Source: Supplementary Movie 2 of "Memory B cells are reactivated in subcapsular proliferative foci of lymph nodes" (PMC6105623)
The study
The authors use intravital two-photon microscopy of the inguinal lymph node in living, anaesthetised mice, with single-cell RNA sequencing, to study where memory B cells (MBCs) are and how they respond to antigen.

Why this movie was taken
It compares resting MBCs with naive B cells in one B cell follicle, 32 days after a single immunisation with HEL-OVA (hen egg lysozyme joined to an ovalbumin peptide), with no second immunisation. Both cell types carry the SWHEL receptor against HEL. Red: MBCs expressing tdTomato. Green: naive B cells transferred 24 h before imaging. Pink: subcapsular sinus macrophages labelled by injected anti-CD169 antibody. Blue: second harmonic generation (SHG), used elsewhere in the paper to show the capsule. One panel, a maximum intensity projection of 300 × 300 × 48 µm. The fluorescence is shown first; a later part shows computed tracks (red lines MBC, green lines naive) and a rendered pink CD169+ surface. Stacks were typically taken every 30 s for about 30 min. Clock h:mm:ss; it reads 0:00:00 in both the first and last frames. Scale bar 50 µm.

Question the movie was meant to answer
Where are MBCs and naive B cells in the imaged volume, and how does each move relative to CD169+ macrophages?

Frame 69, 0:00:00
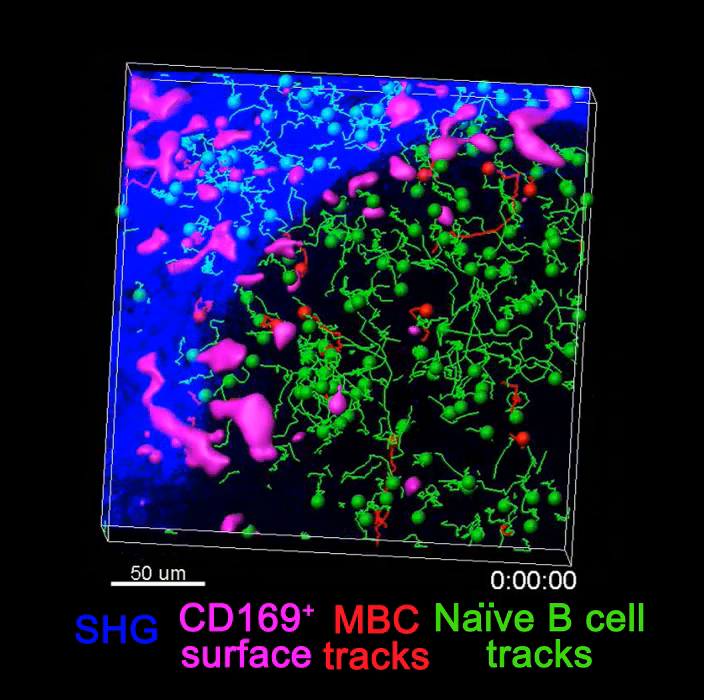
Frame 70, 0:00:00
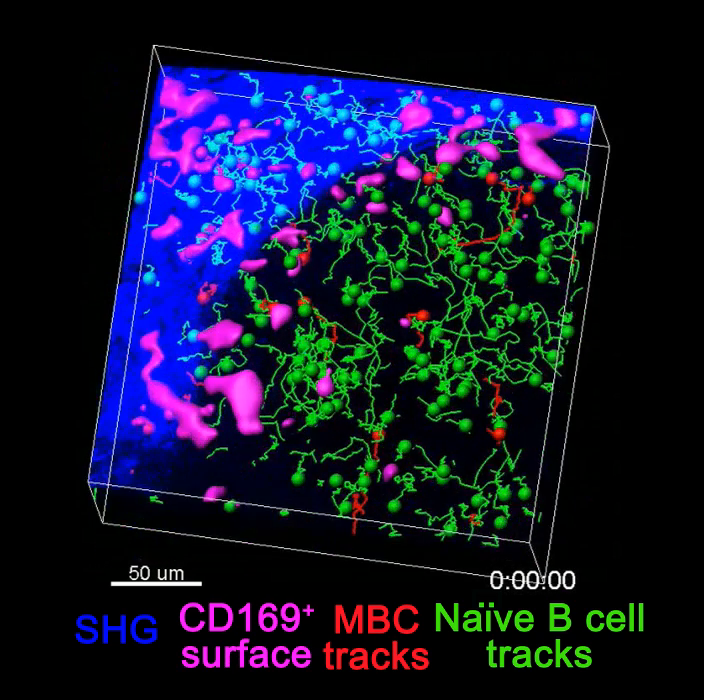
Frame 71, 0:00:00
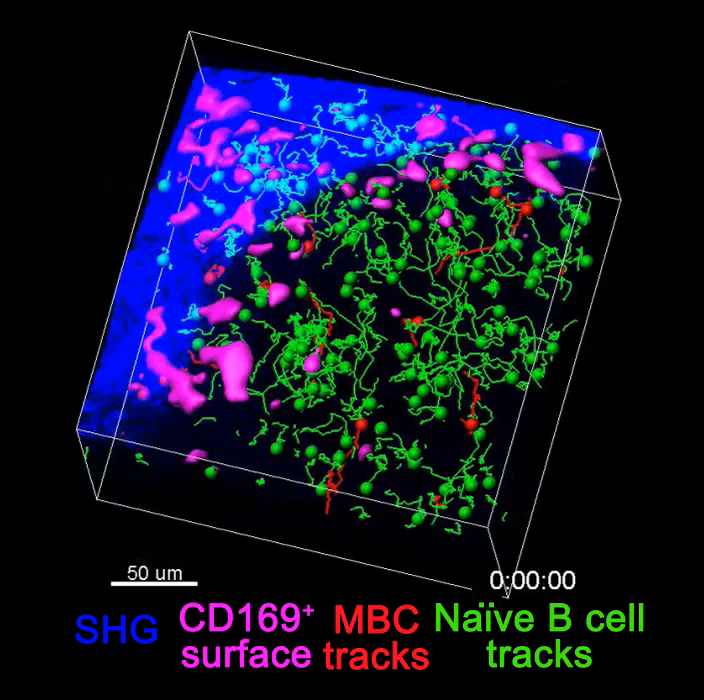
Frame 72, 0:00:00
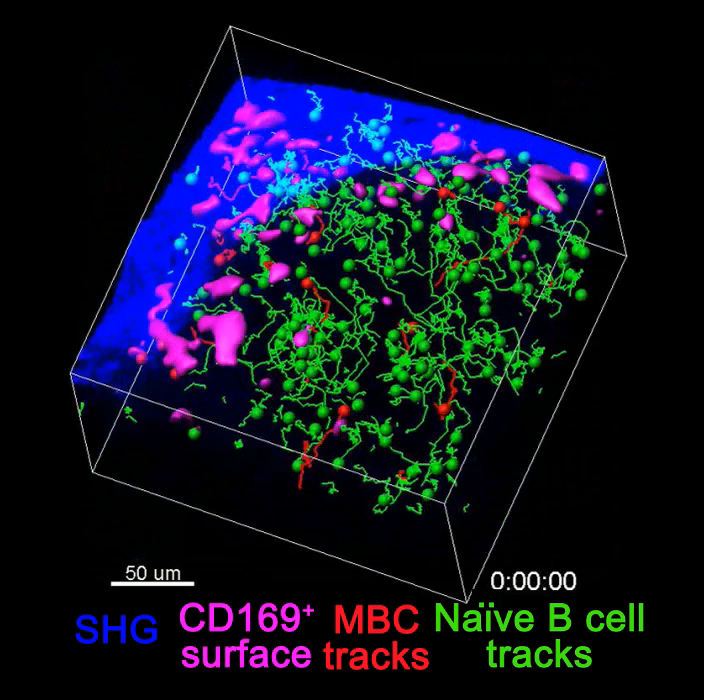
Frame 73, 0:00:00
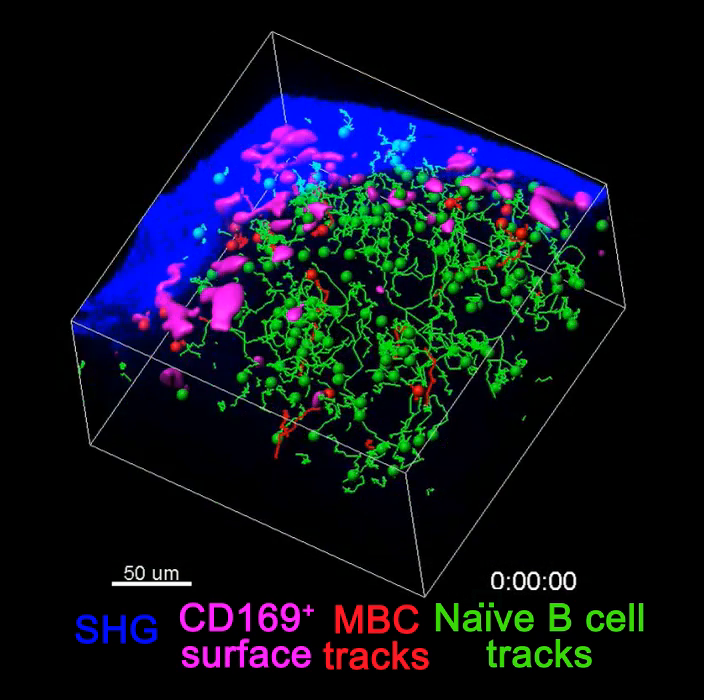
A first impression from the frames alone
Several MBCs occupy a margin that naive B cells with the same receptor use little. Seen: with SHG and cell markers removed, the capsule MBC's loop and several short MBC paths by the lower macrophages lie where naive tracks are sparse, while naive tracks are dense at the upper border and inside the follicle. The capsule MBC has no large macrophage close by. Inference: the difference may be a compartment at the follicle edge or interfollicular margin that naive cells do not favour, and macrophage distance alone would miss it. Uneven depth or detection under the SHG could mimic this.

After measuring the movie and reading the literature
Memory cells follow macrophages past the dense follicle
In one imaged follicle, 5 of 24 memory B cell tracks lie on a flank where naive B cells are about half as dense as at the neighbouring border, but naive cells use that flank too and the memory-cell surplus over the rest of the border is not statistically secure.

Whether memory B cells favour a special edge compartment cannot be settled here: it needs cell ratios per tissue volume and a second follicle with naive cells, and neither is available. What can be measured gives it little support.

The observation is partly right. Five of 24 memory-cell tracks lie in the left and lower margin, where naive tracks are about a third as dense as at the upper-left border. Three of those five have almost no naive track around them. 'Use little' goes too far: the raw fluorescence shows about 9.5 naive cells there in an average frame, half the upper-left density and just as bright, and naive cells cross the lower macrophage mass. The capsule cell is 15-19 µm from a macrophage surface in projection, so it is not clearly remote.

Over all 24 tracks, memory cells are not drawn to naive-poor ground: naive density around them matches random places (p=0.67; p=0.29 and 0.30). It is the naive cells that cluster, in the interior. The margin has more memory cells per naive cell than the field as a whole (p=0.04), but so does the upper-left border, and against the rest of the border the surplus is not significant (p=0.13; 0.07-0.35 when the edge is moved). The strongest number for the claim is 4 of 19 near-macrophage tracks (p=0.045), in a region chosen after looking.

The best account is that memory cells follow the macrophage layer while naive cells fill the follicle body. In side view the naive signal falls about 4.5-fold from one flank to the other, yet memory-cell signal is similar on both and macrophage signal is higher on the naive-poor side. I first thought the naive column was just shallower there; the side view did not support that. Naive density near macrophages is itself uneven, so the flank does differ for naive cells. Why is untested.

The paper reports the underlying bias: about 80% of memory cells within 20 µm of sinus macrophages against under 50% of naive cells, plus distance from the capsule. Fig. 2 shows movement, not position. Nothing I read maps the border sideways; that unevenness is all that would be new. PMC9072412 shows memory-type B cells at and in the sinus during an active response.

Cautions: red cells under saturated blue look macrophage-pink, and the stated dimensions do not match the scale bar or rendered box.

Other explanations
1. A distinct edge or interfollicular compartment that MBCs actively favour and naive cells avoid (about 12%). For: margin vs whole field p=0.043 by raw cells and 0.004 by tracks; near-macrophage p=0.045; the naive decline is seen from top and side. Against: naive cells still at half the upper-left density; excess over other border not significant (p=0.13); MBC per CD169 signal not raised; post hoc region, 5 of 24 tracks, one follicle; no stromal stain.
2. Naive cells lost under SHG or at depth (about 10%). For: SHG is saturated; tracks understate naive cells in the margin (0.37 of upper left by tracks, 0.50 by raw cells). Against: naive brightness in the margin is normal and many cyan naive cells are seen under the upper-left SHG.
3. False or poorly defined MBC tracks (about 8%). For: red plus blue reads as magenta, the CD169 colour; raw red at the capsule loop is faint. Against: clear red round cells by the lower macrophages in frames 22-30; authors verified tracks manually.

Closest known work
PMC6105623 (source, opened): nearest. Same cells, same movie; reports the radial bias of MBCs toward SCS macrophages. Left as new: only the unevenness along the border, which is not statistically secure here.
PMC9072412 (passages read): at day 6-8 GC-derived memory-like B cells sit below and inside the SCS and some pause at its macrophages; interfollicular region is marked in Fig. 1a. Differs: active response, no compared co-transferred naive cells in the passages read.
PMC5017864 (passages read): CCR6-dependent innate-like lymphocytes near the SCS, CCL20 over follicular and interfollicular areas. A possible cue for CCR6+ MBCs; not about B cells.
PMC6804911 (opened): commentary describing the subcapsular niche as running all along the node below the sinus floor; no new MBC data.

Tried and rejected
Shallow-column account of the naive decline: tested in side view and dropped. First raw-cell density test void (integer positions collapsed to zero), redone with floats and edge correction. Depth of the capsule MBC by hand triangulation abandoned: perspective made estimates inconsistent. A window scan over the field gave best local p 0.003 and global p 0.047 against naive layout: MBCs differ from naive cells in layout, as the paper says, but the scan did not report which window and cannot single out this margin. Tests treat track groups as independent. Drift 6 px, about 3 µm, over 31 frames, too small to matter. Searches for a resting MBC interfollicular or perifollicular niche found nothing closer.

